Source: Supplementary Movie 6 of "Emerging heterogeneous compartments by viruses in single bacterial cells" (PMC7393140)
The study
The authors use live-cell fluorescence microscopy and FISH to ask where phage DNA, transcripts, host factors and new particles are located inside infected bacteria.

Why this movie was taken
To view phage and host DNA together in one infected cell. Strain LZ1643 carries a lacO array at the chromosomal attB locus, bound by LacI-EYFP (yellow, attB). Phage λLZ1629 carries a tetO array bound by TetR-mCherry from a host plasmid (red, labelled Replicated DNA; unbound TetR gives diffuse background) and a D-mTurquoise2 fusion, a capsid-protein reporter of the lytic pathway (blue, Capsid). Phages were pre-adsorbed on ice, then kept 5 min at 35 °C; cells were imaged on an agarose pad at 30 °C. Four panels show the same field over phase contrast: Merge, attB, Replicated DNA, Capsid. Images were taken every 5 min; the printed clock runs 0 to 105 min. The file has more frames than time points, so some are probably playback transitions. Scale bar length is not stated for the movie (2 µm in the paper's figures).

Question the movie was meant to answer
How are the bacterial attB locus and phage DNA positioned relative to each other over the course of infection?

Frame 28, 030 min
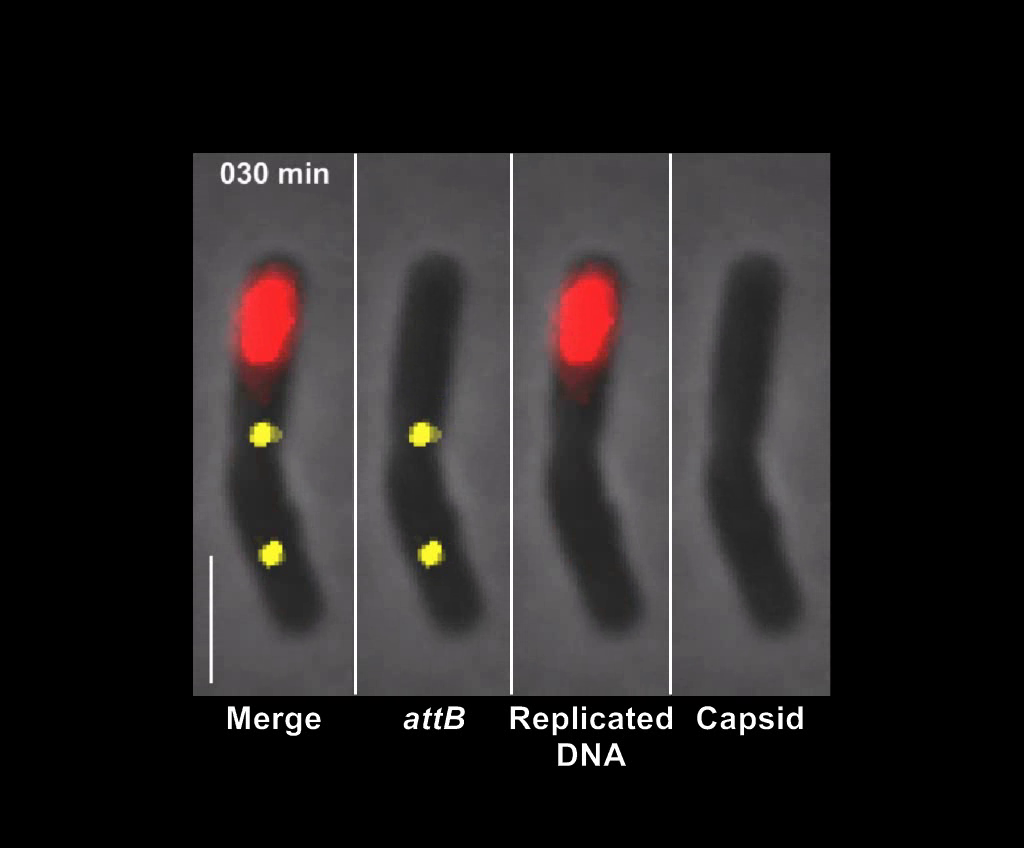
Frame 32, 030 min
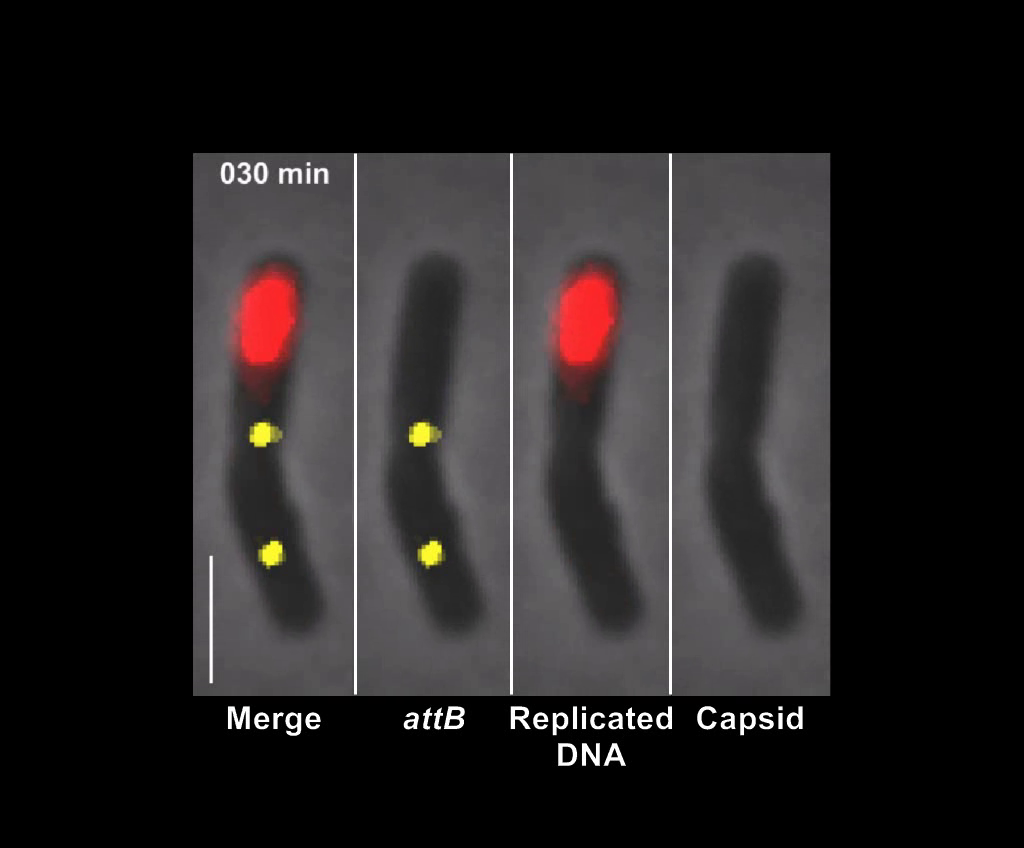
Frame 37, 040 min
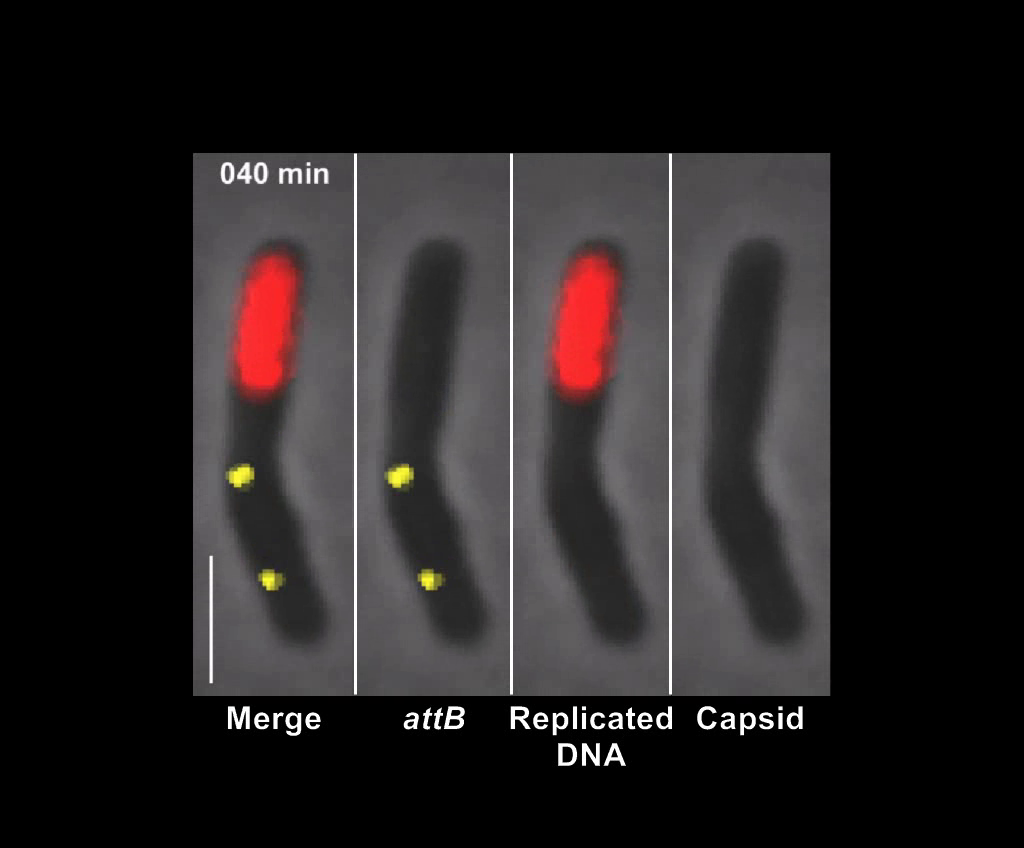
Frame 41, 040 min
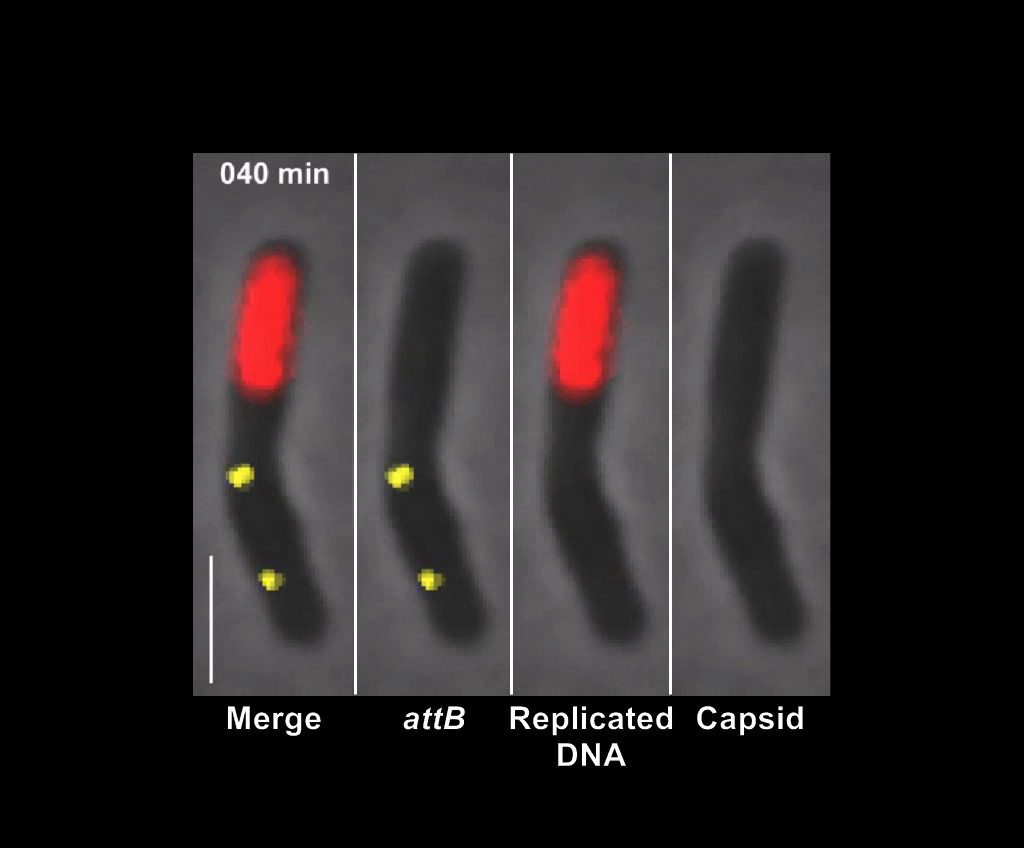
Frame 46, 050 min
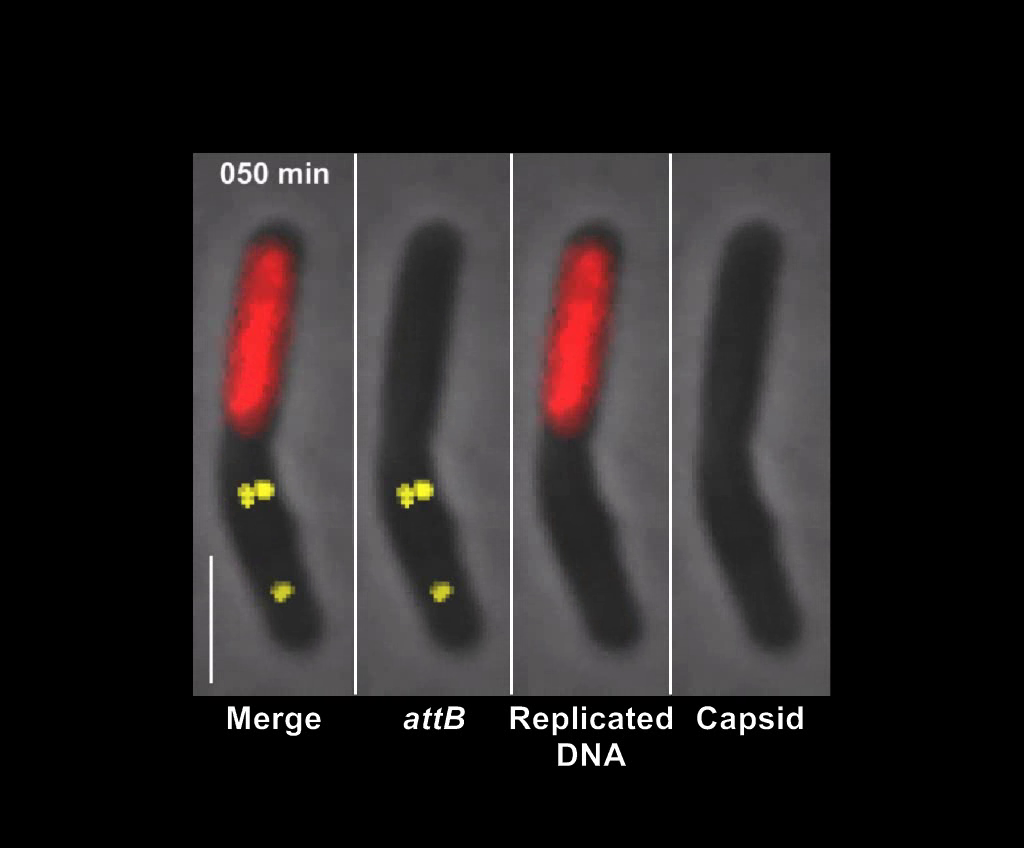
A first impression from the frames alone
Segregated attB loci are brought back together while the host elongates. Seen: the two attB foci sit farthest apart at about 25 min. Their separation then shrinks, with small reversals, to roughly half or less by 95 min, while the cell gets clearly longer. The far locus keeps a roughly steady distance from its pole after about 40 min, so most of the closing comes from the near locus being carried toward it. Known: in growing E. coli, separated sister loci normally stay apart or move farther apart. Inference: phage DNA expanding from one pole may squeeze both nucleoids into a shrinking space, undoing the spatial result of segregation. Directed host movement is not needed. The notes mention loci drawing closer, but the summary does not treat this as reversed segregation or compaction.

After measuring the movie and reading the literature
Growing phage DNA crowds two host loci together
In one infected bacterium, two copies of a chromosome site that had already moved apart came back to less than half their greatest distance while the cell grew longer and phage DNA filled it from one end, as the authors' own figure already plots.

What cannot be settled comes first: no movie here labels the whole nucleoid or ribosomes, and none shows an uninfected division-blocked cell or a non-replicating phage. Cause and chromosome compaction are therefore inferred.

A bacterium preparing to divide normally keeps its copied chromosomes apart. In this lambda-infected cell the positions of two attB loci, probably on sister chromosomes, reverse that order. They were 2.2 µm apart at 5-20 min, 2.4 µm at 25 min and 1.0 µm at 95 min, while the cell lengthened from 5.7 to 8.1 µm after 25 min. Bending does not explain it, since straight-line distance falls equally. The far locus keeps its distance from its pole; the near one travels. Most closing is over by 55 min.

The other attB movies show what depends on geometry. Closing occurs in 2 of 2 displayed cells with phage DNA outside the locus pair (Movies 6 and 8), opening in 1 of 1 with phage DNA between the loci (Movie 7), and no sustained closing in 1 of 1 non-lytic cell before division (Movie 5). These are the authors' chosen examples, so the counts support pushing by phage DNA but do not measure how often sisters re-approach.

Several measurements do not fit a simple piston. In Movie 6, distance falls by a quarter to a third by 40 min while the zone beyond the visible front stays near 260 px and the gap from front to near attB grows from 41 to 78 px. From 60 to 90 min distance is flat while the zone shrinks. At 90-95 min the faint phage edge reaches slightly past the near locus. In Movie 8 the loci re-open to 104 px just before lysis. Unlabelled nucleoid, sideways displacement or dim phage DNA could explain these.

An early reversal driven by redirected gene expression was considered, because stopping transcription reverses sister separation in uninfected cells. Movie 8 shows no early closing, Movie 7 shows a locus sitting at the phage edge, and the control can drop 27 px in one step, so I lowered this possibility. The near locus also crosses an unfinished mid-cell waist at 30-40 min, seen in one cell only.

The source paper already holds the central result. Fig. 3b-c show this cell and its converging attB tracks, Fig. 3g shows the squeeze cell, and the text attributes displacement to expanding phage DNA in 108, 56 and 15 of 179 cells. Supplementary Figs 9-11 add cluster growth, attB histograms and attB-to-phage distance, not sister distance. Polar drift of attB was known earlier. What remains new is a measurement in one cell.

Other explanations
1. Redirected host gene expression or polysomes reverse sister separation. For: Movie 6 closes ahead of the visible front at 25-40 min; in uninfected cells rifampicin reverses sister-nucleoid separation after about 30 min and plasmid expression displaces nucleoids (PMC12187137); phage mRNA stays with phage DNA. Against: Movie 8 does not close early (about 90 px at 20-45 min); in Movie 7 the loci only move apart and the upper locus sits at the phage edge with no stand-off (83.6 px against edge 91 at 35 min). No ribosome label. About 12% as main cause.
2. Uneven wall growth carries the near locus. Against: waist stays at 0.46-0.51 of length and the locus crosses it. About 3%.
3. Division-blocked cells re-centre or merge nucleoids without phage DNA. Not testable: no uninfected filament in the movies opened. PMC12187137 notes well-separated nucleoids typically did not fuse under chloramphenicol. About 8%.
4. Artefact (bend, tilt, focus, display). Straight and midline distances agree; length rises. About 4%.
5. Chance wandering: total fall is about 6 times the scatter, though the control shows single drops of 27 px. About 3%.

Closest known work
Nearest: PMC7393140 (source, opened in passages): same cell, convergence plotted in Fig. 3c and cause named. Left as new: only the sister-to-sister distance against cell growth and its timing, in one cell.
PMC5300877 (opened in passages): attB drifts poleward in lytic but not lysogenic or uninfected cells; no phage-push mechanism or sister distance in passages read.
PMC12187137 (opened in passages): sister-nucleoid separation stops then reverses after rifampicin; plasmid expression displaces nucleoids; no infection experiment in passages read.
PMC4488752 (opened in passages): nucleoids contract under translation or transcription drugs; no phage.
PMC3961180 (not opened, search abstract): lambda Kil blocks FtsZ rings, relevant to the unfinished waist.
PMC10066036 (not opened, search abstract): mycobacteriophage DNA replicates in zones away from host replication foci.

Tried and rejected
Half-maximum phage front: unstable as TetR signal changes, replaced by fixed cutoffs, which agree for 25-40 min; after about 60 min only the lowest gives one continuous zone. Before 25 min free TetR makes the lower cutoffs unusable. In Movie 8 the central zone is reliable only from about 35 min for the same reason. Proportional squeeze (distance tracking free-zone length) was tried and fails in Movie 6 at 25-40 and 60-90 min. Movie 5 after division (65 min on) was discarded because two touching cells break the midline. A waist test on the capsid panel stopped with an error and was redone on the attB panel. Movie 8 at 80 min merges both foci and was left out. Movies 1-4 not opened: those strains lack the attB label. Clocks in Movies 5 and 7 are offset by 1-3 min from nominal times.

